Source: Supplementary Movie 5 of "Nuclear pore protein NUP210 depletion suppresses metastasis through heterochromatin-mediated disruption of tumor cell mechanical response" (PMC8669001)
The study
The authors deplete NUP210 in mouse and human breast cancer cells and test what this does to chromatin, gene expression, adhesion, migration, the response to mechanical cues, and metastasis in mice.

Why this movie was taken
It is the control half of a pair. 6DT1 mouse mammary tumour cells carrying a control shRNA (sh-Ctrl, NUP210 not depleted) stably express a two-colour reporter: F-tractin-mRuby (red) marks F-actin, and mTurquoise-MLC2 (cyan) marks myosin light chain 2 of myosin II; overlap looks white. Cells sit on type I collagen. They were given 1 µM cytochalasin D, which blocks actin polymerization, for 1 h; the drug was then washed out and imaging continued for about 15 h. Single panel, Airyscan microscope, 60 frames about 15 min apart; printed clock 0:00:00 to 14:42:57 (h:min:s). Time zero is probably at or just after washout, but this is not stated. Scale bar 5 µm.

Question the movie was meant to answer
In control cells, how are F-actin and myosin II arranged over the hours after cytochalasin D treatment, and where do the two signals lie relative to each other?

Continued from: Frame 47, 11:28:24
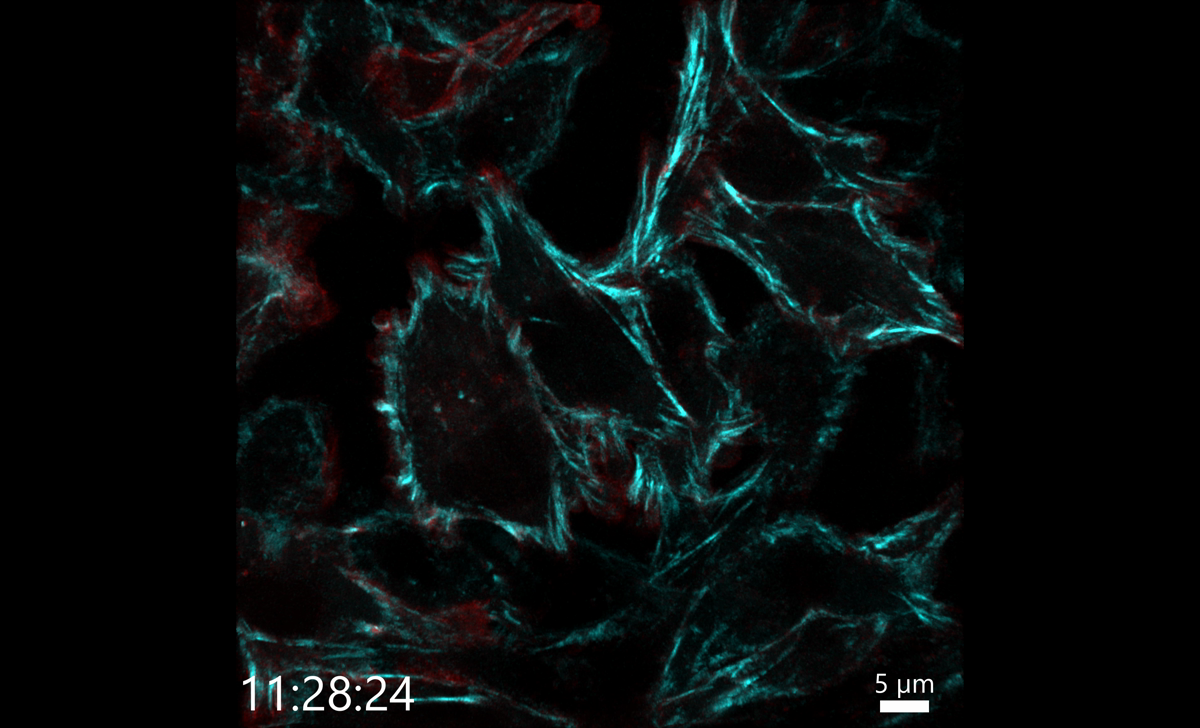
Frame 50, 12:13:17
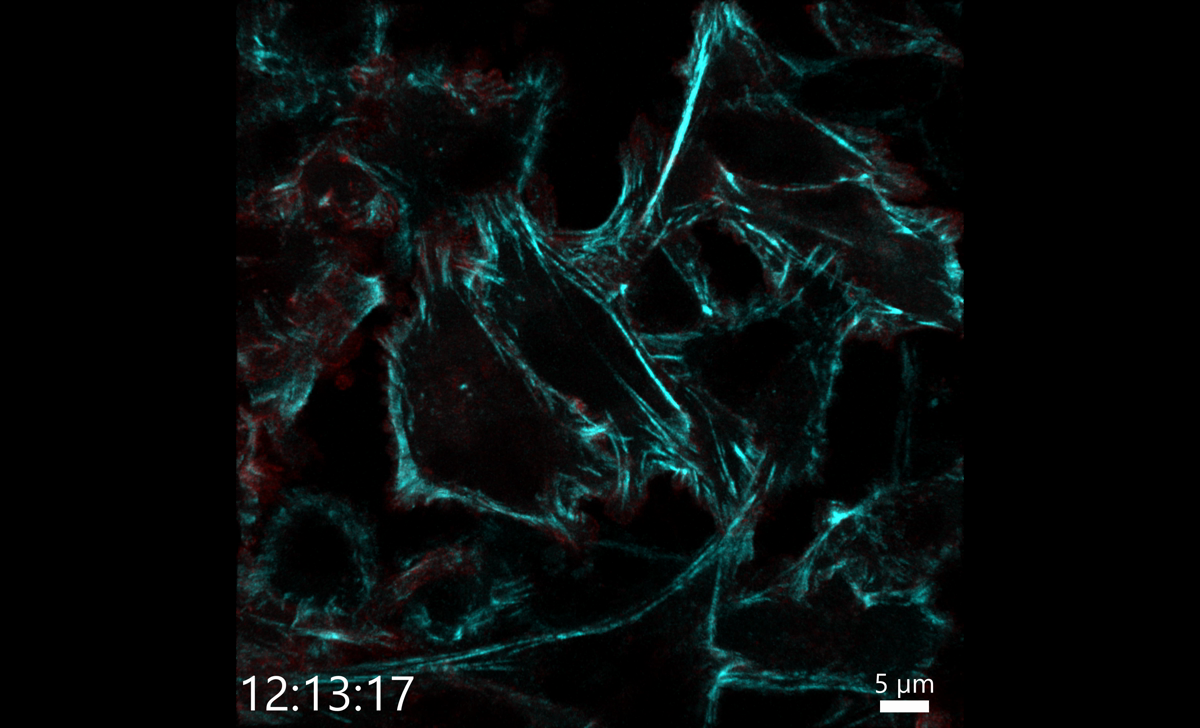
The adjoining cell rebuilds the load path it had lost, now apparently coupled to its neighbour below. MLC2 strands run from its upper border towards the foot again by 11:58, and by 12:13 they converge on the lower cell's attachment. That attachment is also one end of a cable in the lower cell, roughly 45 µm long and spanning it by 11:43, which is a single curve with loose side bundles gathered in by 12:13. Tension therefore probably passes from cell to cell through this shared site.

Along the channel, the multi-stranded bundle condenses into one thick, straight cable, probably as myosin draws its filaments together. An F-actin fringe with short MLC2 bundles now lies on its channel side, while an arc spans the rounded channel base. The cable is therefore no longer the leading margin throughout: protrusion has resumed ahead of it.

The small gap at the central cell's upper corner closes as fanned MLC2 bundles meet the neighbour. Along its left and lower flanks, ribs partly merge back into smooth cables. The weakly labelled cell beside the adjoining cell also spreads to its border, where short MLC2 bundles now meet the junctional cable at steep angles, perhaps new pulling sites.

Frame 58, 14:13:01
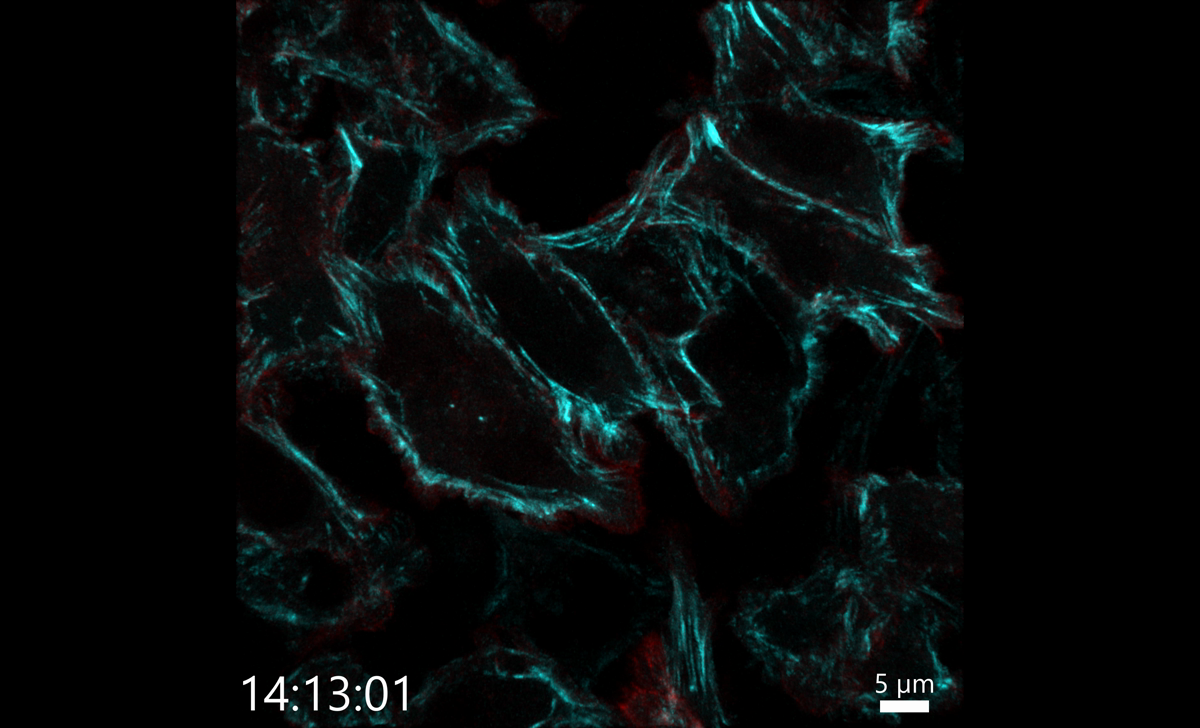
The group keeps trading long MLC2 bundles for local ones, probably as anchorages fail. By 12:28 the lower cell's 45 µm cable has gone from the shared site, so that coupling was brief. The adjoining cell, its foot now free with an F-actin-rich tip, still holds bundles along its whole length until about 13:13. Its upper-left neighbour then draws into a pointed arm edged by MLC2 cables, and a gap opens between them. By 13:58 the adjoining cell's bundles lie mainly along its borders and its foot has shortened; MLC2 tufts remain there at 14:13.

Along the channel, the fringe is absorbed by 13:13 as cable and base arc join into one smooth margin. This holds until 13:58; by 14:13 its upper end has dropped roughly 10 µm to a bright MLC2 node, leaving looser strands, probably because that anchor slipped. Until then this bundle had lasted nearly three hours, far longer than most cables here.

The central cell briefly meets its left neighbours, then frees that flank. At 14:13 it has a continuous MLC2 band just behind a narrow F-actin fringe, the same zoning as early on.

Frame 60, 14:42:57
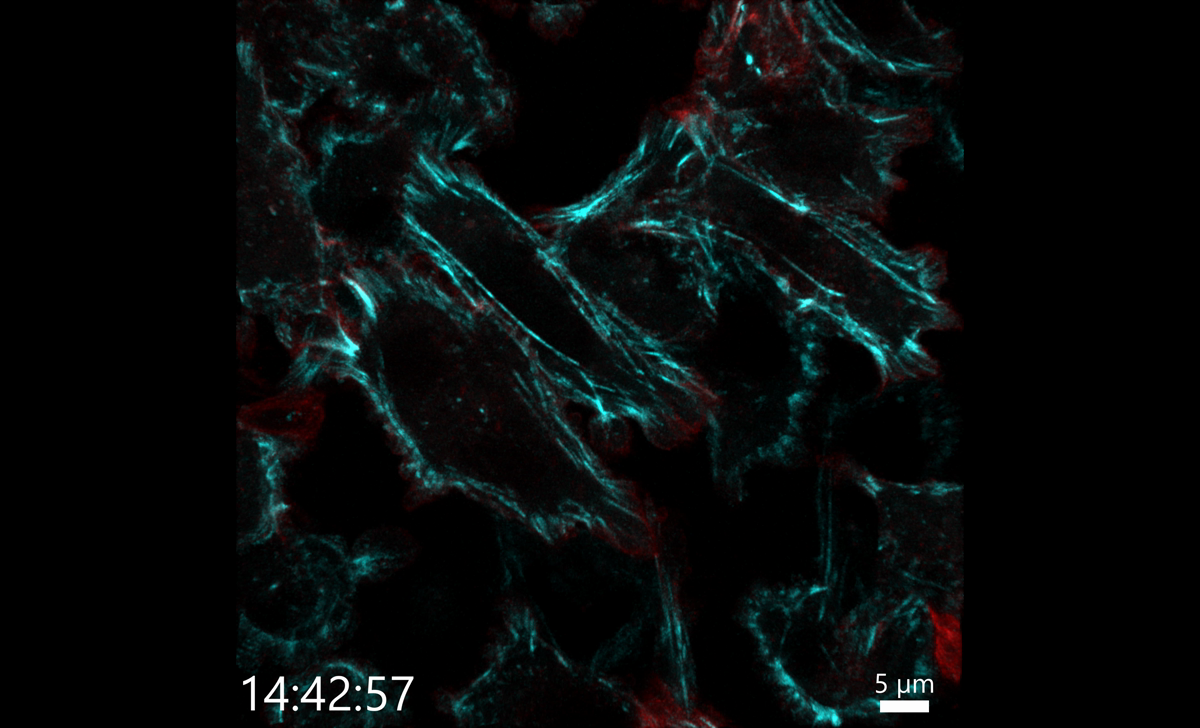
The adjoining cell rebuilds bundles along its length. Its foot widens into parallel MLC2 bundles behind an F-actin-rich tip by 14:27, over ground where its right-hand neighbour's arm had been. By 14:42 long bundles line both flanks of a narrow, spindle-like body, probably because the foot regained anchorage and myosin tension aligned the filaments.

Along the channel, the bright MLC2 node splays into short bundles while an F-actin-rich protrusion from above reaches that corner. The base keeps its cable, so the slip was local.

The central cell keeps a continuous MLC2 band along its left flank, but towards its tip the lower band thins and gives way to short ribs by 14:42. Two bright arcs form at its left corner, and its F-actin-rich tip meets a thin bundle from below, perhaps sharing load.

Nearly 15 hours on, these control cells still assemble and dismantle contractile bundles: MLC2 overlaps F-actin in cables, while F-actin alone leads protrusions. What this owes to NUP210 needs the depleted cells.

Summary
In these control cells, actin assembly appears to push edges outward while myosin II gathers filaments into bundles that probably pull on attachments and neighbours; force is not measured. At 0:00 the central cell already has cables, plus clumps and meshwork that may be left from cytochalasin D; these reorganize into bundles within about 30 minutes. From 0:59 to 2:29 four cells round up, one partly outside the field; one forms a furrow-like waist and separates, suggesting that cortical actomyosin works again. By 4:59 the cells form a patchy sheet, with MLC2 mainly in edge arcs, junctional bundles and short ribs around sparsely labelled interiors. The lower gap then repeatedly narrows and reopens, nearly filling at 8:28 and again by 9:13, while an upper hole grows into a channel by 11:28. Many cables form, merge and vanish within 15–60 minutes, probably as anchorage and contact change, but some last: the channel bundle persists from 11:13 to 13:58. At 14:42 several cells are elongated between long flank bundles, still with F-actin-rich tips.

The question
The movie answers partly. MLC2 and F-actin overlap in bundles, edge arcs and early central clumps, while F-actin extends beyond MLC2 in ruffles, protrusions and bundle tips. In every period sampled, F-tractin relative to MLC2 is about 20–50% higher in the outermost micrometre of free edges than in the next two. Fine-scale overlap stays similar (correlation 0.40–0.52), but the location changes: MLC2 just inside free edges is about 1.1 times the interior level at the start and 1.4–2 times after 6:14, with a brief early rise at 0:30–1:00. The 0:00, 8:28 and 14:42 frames show this. F-tractin dims about fivefold while MLC2 loses only a third, probably mainly through photobleaching: the brightest late F-tractin cells enter at the field margins, and the one followed dims within an hour. Without pre-drug or undrugged cells, recovery cannot be separated from ordinary remodelling, nor can NUP210's role be judged here.

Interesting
1. MLC2-rich rims do not predict closure. Beneath one persistent arch the lower gap shrank (3:44–4:59), doubled in area (by 5:44) and shrank again (by 6:29); it finally filled as its rim loosened and neighbours spread (8:28). The upper gap, in contrast, closed with a bright rim (2:59). Direction may depend on how firmly the rim's ends are anchored. I am moderately confident of the mismatch, less of the cause; laser-cutting the rim, traction imaging and local Rac or myosin inhibition would test it.

2. Short MLC2 bundles meet cell–cell borders at steep angles (4:59, 8:28), and load paths seem to pass between neighbours. These could be tensile junctions, but might be matrix adhesions beneath overlapping cells. The arrangement is clear, the coupling uncertain. E-cadherin, vinculin and paxillin imaging, with junction cutting, would distinguish them.

3. Four cells rounded within about 90 minutes (0:59–2:29), and two further round outlines appear later (6:59, 8:13), possibly the same cell. Cytochalasin D may have delayed division and released cells together, or this may be chance. One division is likely; synchrony is only a guess from so few cells. DNA labelling and division counts with and without drug would test it.

